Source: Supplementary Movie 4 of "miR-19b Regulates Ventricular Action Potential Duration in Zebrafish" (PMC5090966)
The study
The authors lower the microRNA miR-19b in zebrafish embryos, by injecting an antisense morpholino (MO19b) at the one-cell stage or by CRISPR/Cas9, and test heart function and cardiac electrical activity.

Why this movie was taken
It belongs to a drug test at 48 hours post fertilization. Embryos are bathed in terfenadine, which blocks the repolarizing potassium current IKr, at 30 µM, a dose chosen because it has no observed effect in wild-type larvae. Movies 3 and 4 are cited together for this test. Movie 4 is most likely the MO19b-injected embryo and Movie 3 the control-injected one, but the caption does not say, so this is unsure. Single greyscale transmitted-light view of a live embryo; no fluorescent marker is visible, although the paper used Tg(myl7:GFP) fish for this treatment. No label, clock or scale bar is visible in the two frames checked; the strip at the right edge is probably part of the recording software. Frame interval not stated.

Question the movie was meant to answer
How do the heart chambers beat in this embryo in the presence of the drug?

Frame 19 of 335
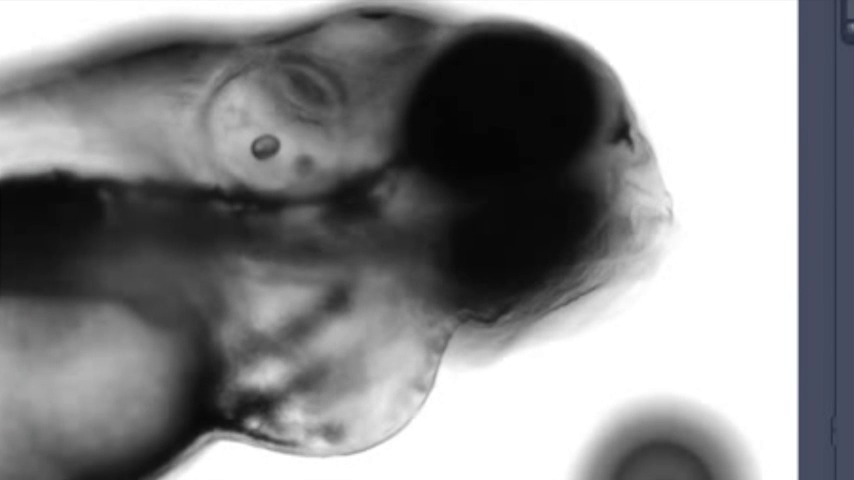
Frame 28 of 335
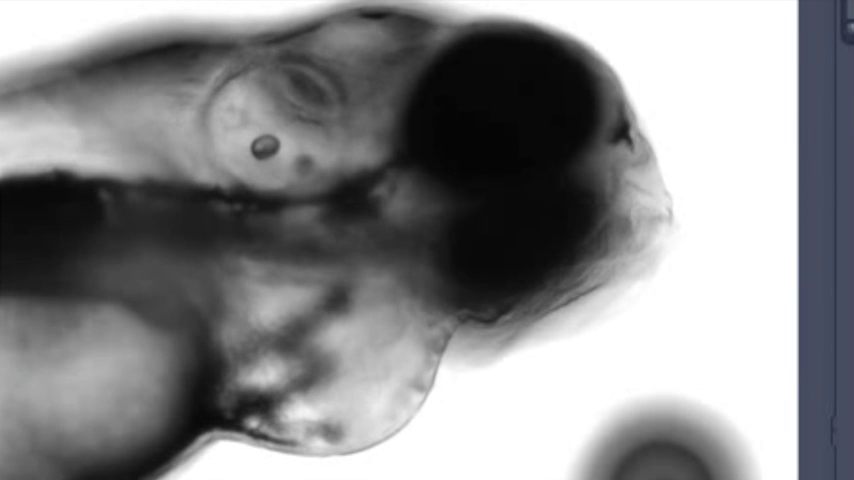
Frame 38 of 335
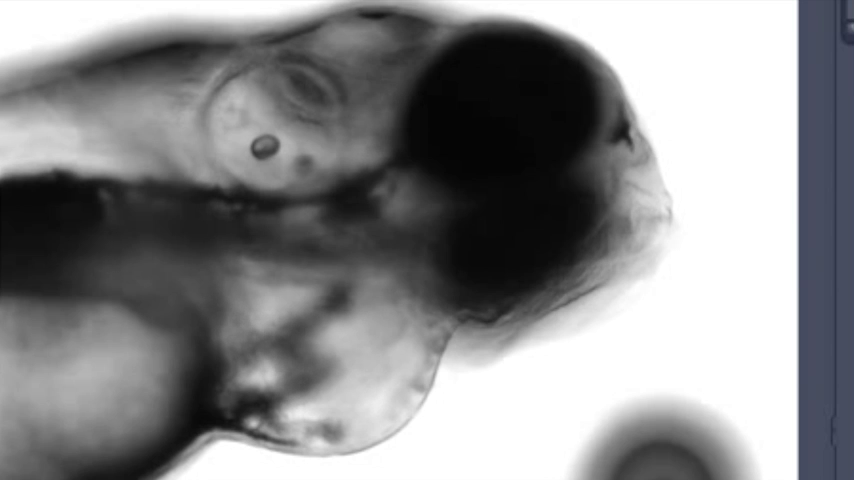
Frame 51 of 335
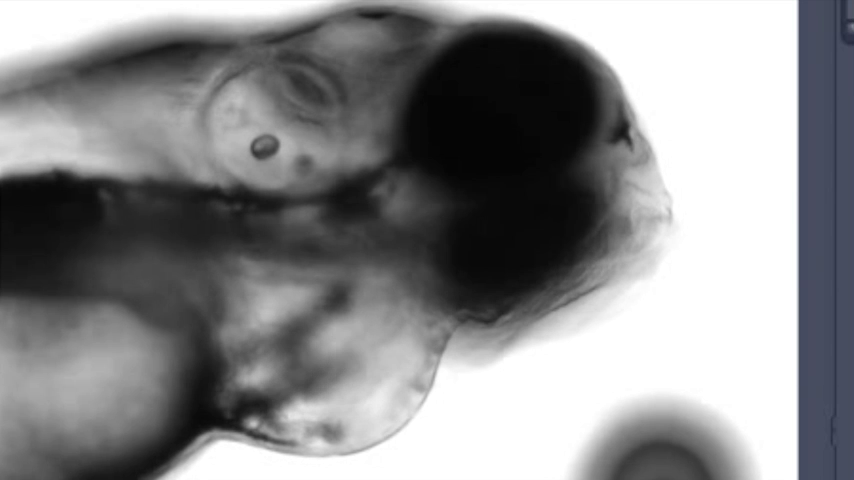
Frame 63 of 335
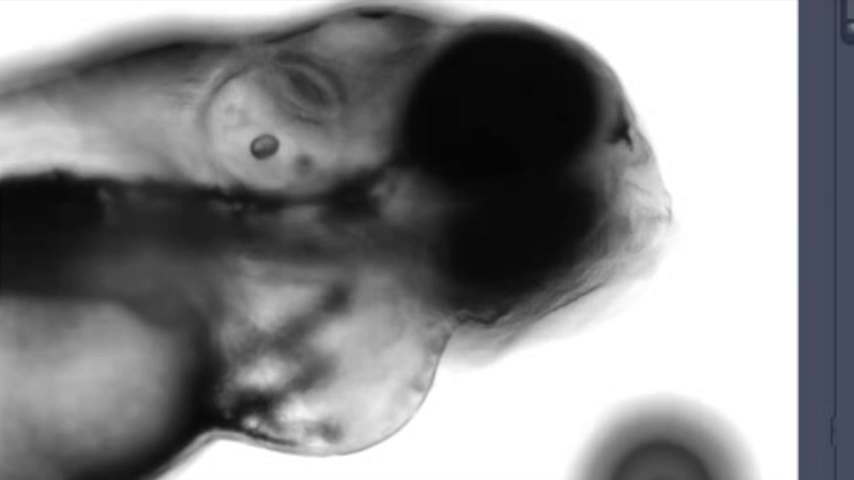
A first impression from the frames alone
The ventricle refills differently before and after the unanswered atrial beat, a possible mechanical sign of late repolarization. Seen: in the kymograph each ventricular beat opens a pale interval that stays pale for about 15 frames and shows little of the drift seen later. The mid-cycle atrial movement cuts it off sharply. After that movement the same tissue darkens steadily until the next beat. Both intervals last a similar time, so equal passive inflow into a relaxed chamber should darken both. Inference: the ventricle may still be partly contracted, with calcium and voltage not yet recovered, when the blocked impulse arrives, and become compliant only afterwards. Blocked conduction at the canal alone does not predict this delay in filling. Alternatively, the atrium may simply be empty early in the cycle, or the heart may rotate.

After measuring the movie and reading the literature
Heart refills unevenly around a blocked atrial beat
In a drug-treated zebrafish embryo whose ventricle answers every second atrial beat, one patch of the heart darkens (refills) only after the unanswered beat, but a neighbouring patch does so before it and the ventricle is already about nine-tenths relaxed, so the patch alone does not show that the whole ventricle delays filling.

What this film cannot settle comes first: it shows no voltage, calcium or pressure, one embryo is filmed, and brightness mixes blood, wall thickness and movement.

The heart is in steady 2:1 block, the ventricle beating every 37-39 frames and the atrium twice in that time. The supplement confirms the MO19b larva in terfenadine.

The first reader saw tissue that stays pale after each ventricular beat and darkens only after the unanswered atrial beat. At the sampled spot this holds in 8 of 8 cycles: just before the blocked beat only 16% of the darkening is done, and drift does not explain it. It is not a property of the whole strip. The upper strip has regained essentially all its darkness before the blocked beat, and darkens faster before than after in 8 of 8 cycles; the middle strip is 46% done, also faster before in 8 of 8. Against my reading, a box over the whole strip is only 29% refilled before the blocked beat and slower then in 8 of 8; leaving out the junction, which the dark lobe crosses, gives 49% and the reverse order. So how far filling is delayed depends on where one measures.

The two intervals are also not equal diastoles. The lobe, which I take to be the ventricle, is contracted or relaxing for most of the pale interval: half recovered at 8.6 frames, 80% at 11.6, with the blocked beat at 17.3. Just before that beat it is 87-93% recovered, reaching 90% in 2 of 8 cycles and 95% in none, while its lower edge is past baseline in 8 of 8. The reader is thus right that contraction fills much of the pale interval, and a small residue may persist. That the ventricle becomes compliant only afterwards is not shown.

The blocked beat darkens the spot, part of this is undone, and it settles. Reversing flow is usual at this age, but displaced tissue would do as well.

None of the three other movies has a blocked beat. The treated control's lobe recovers 80% in 7-8 frames against 12: consistent with longer contraction in the block embryo, but one animal each at different rates.

The paper reports the block and plots M-modes but does not discuss filling. The proposed mechanism is in print for terfenadine 2:1 block. What remains is a local, uneven refilling in one embryo.

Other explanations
1. Ventricle still partly contracted, compliant only after the blocked beat (reader), about 25%. For: lobe 7-13% short of baseline just before A2 in 8 of 8; large strip box slower before A2 in 8 of 8; lobe recovery longer in frames than in the control (80% at 11.9 versus 7.2-7.9; one embryo each, different rates); published description in terfenadine 2:1 block. Against: lobe lower edge past baseline before A2 in 8 of 8; upper strip refilled before A2; lobe 80% recovered more than 5 frames earlier.
2. Atrium empty early, about 10%. For: the spot lies on the inflow side. Against: the upstream atrial patch is back at baseline by V+3-6.
3. Rotation or displacement alone, about 5%, though it surely contributes. For: darkness shifts between neighbouring patches; the outer edge moves in about 13 px around A2 (median trace, a check, noisy tracking). Against: not shown to account for the strip's darkening.
4. Drift, focus, repeated frames: rejected; raw and stabilised slopes agree.

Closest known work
PMC8533351 (opened, passages), nearest: larvae in 10 µM terfenadine for 24 h with 2:1 block; "during the missing ventricular excitation, the ventricle remained contracted, suggesting that it was in refractory period due to a prolonged plateau phase and delayed repolarization". Same: mechanism, drug, rhythm. Differs: no MO19b, older larvae; here the lobe is 87-93% relaxed. Left as new: only the uneven refilling of neighbouring patches, in one embryo.
PMC7844309 (opened, passages): review; hERG block prolongs APD and gives 2:1 block. No filling.
PMC2773122 (opened, passages): flow reverses between atrium and ventricle before valves form, most at the AV canal on days 2-3. Fits the to-and-fro; not about block.
PMC8771564 (opened, passages): calcium and contraction imaged together in beating hearts; a suitable test. No such block test in the passages read.
PMC2291041 (opened, passages): ventricular wall-motion tracking at days 2-5; no block.

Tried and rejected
Drift as cause: rejected. Whole-heart optical density as volume: rejected, it rises at contraction. Large strip box: kept as evidence against, but it includes the junction crossed by the dark lobe. Rim tracker on the cycle average jumped to false minima; per cycle at y=345 still noisy, support only. Principal components of Movies 1-3: leading periods 12.6, 21.1 and 13.8 frames, no alternation; intervals of Movies 1 and 2 unknown, so not compared in time. My first report said 90% recovery came about 2 frames before A2: that is a mean, and just before A2 only 2 of 8 cycles reach 90%.

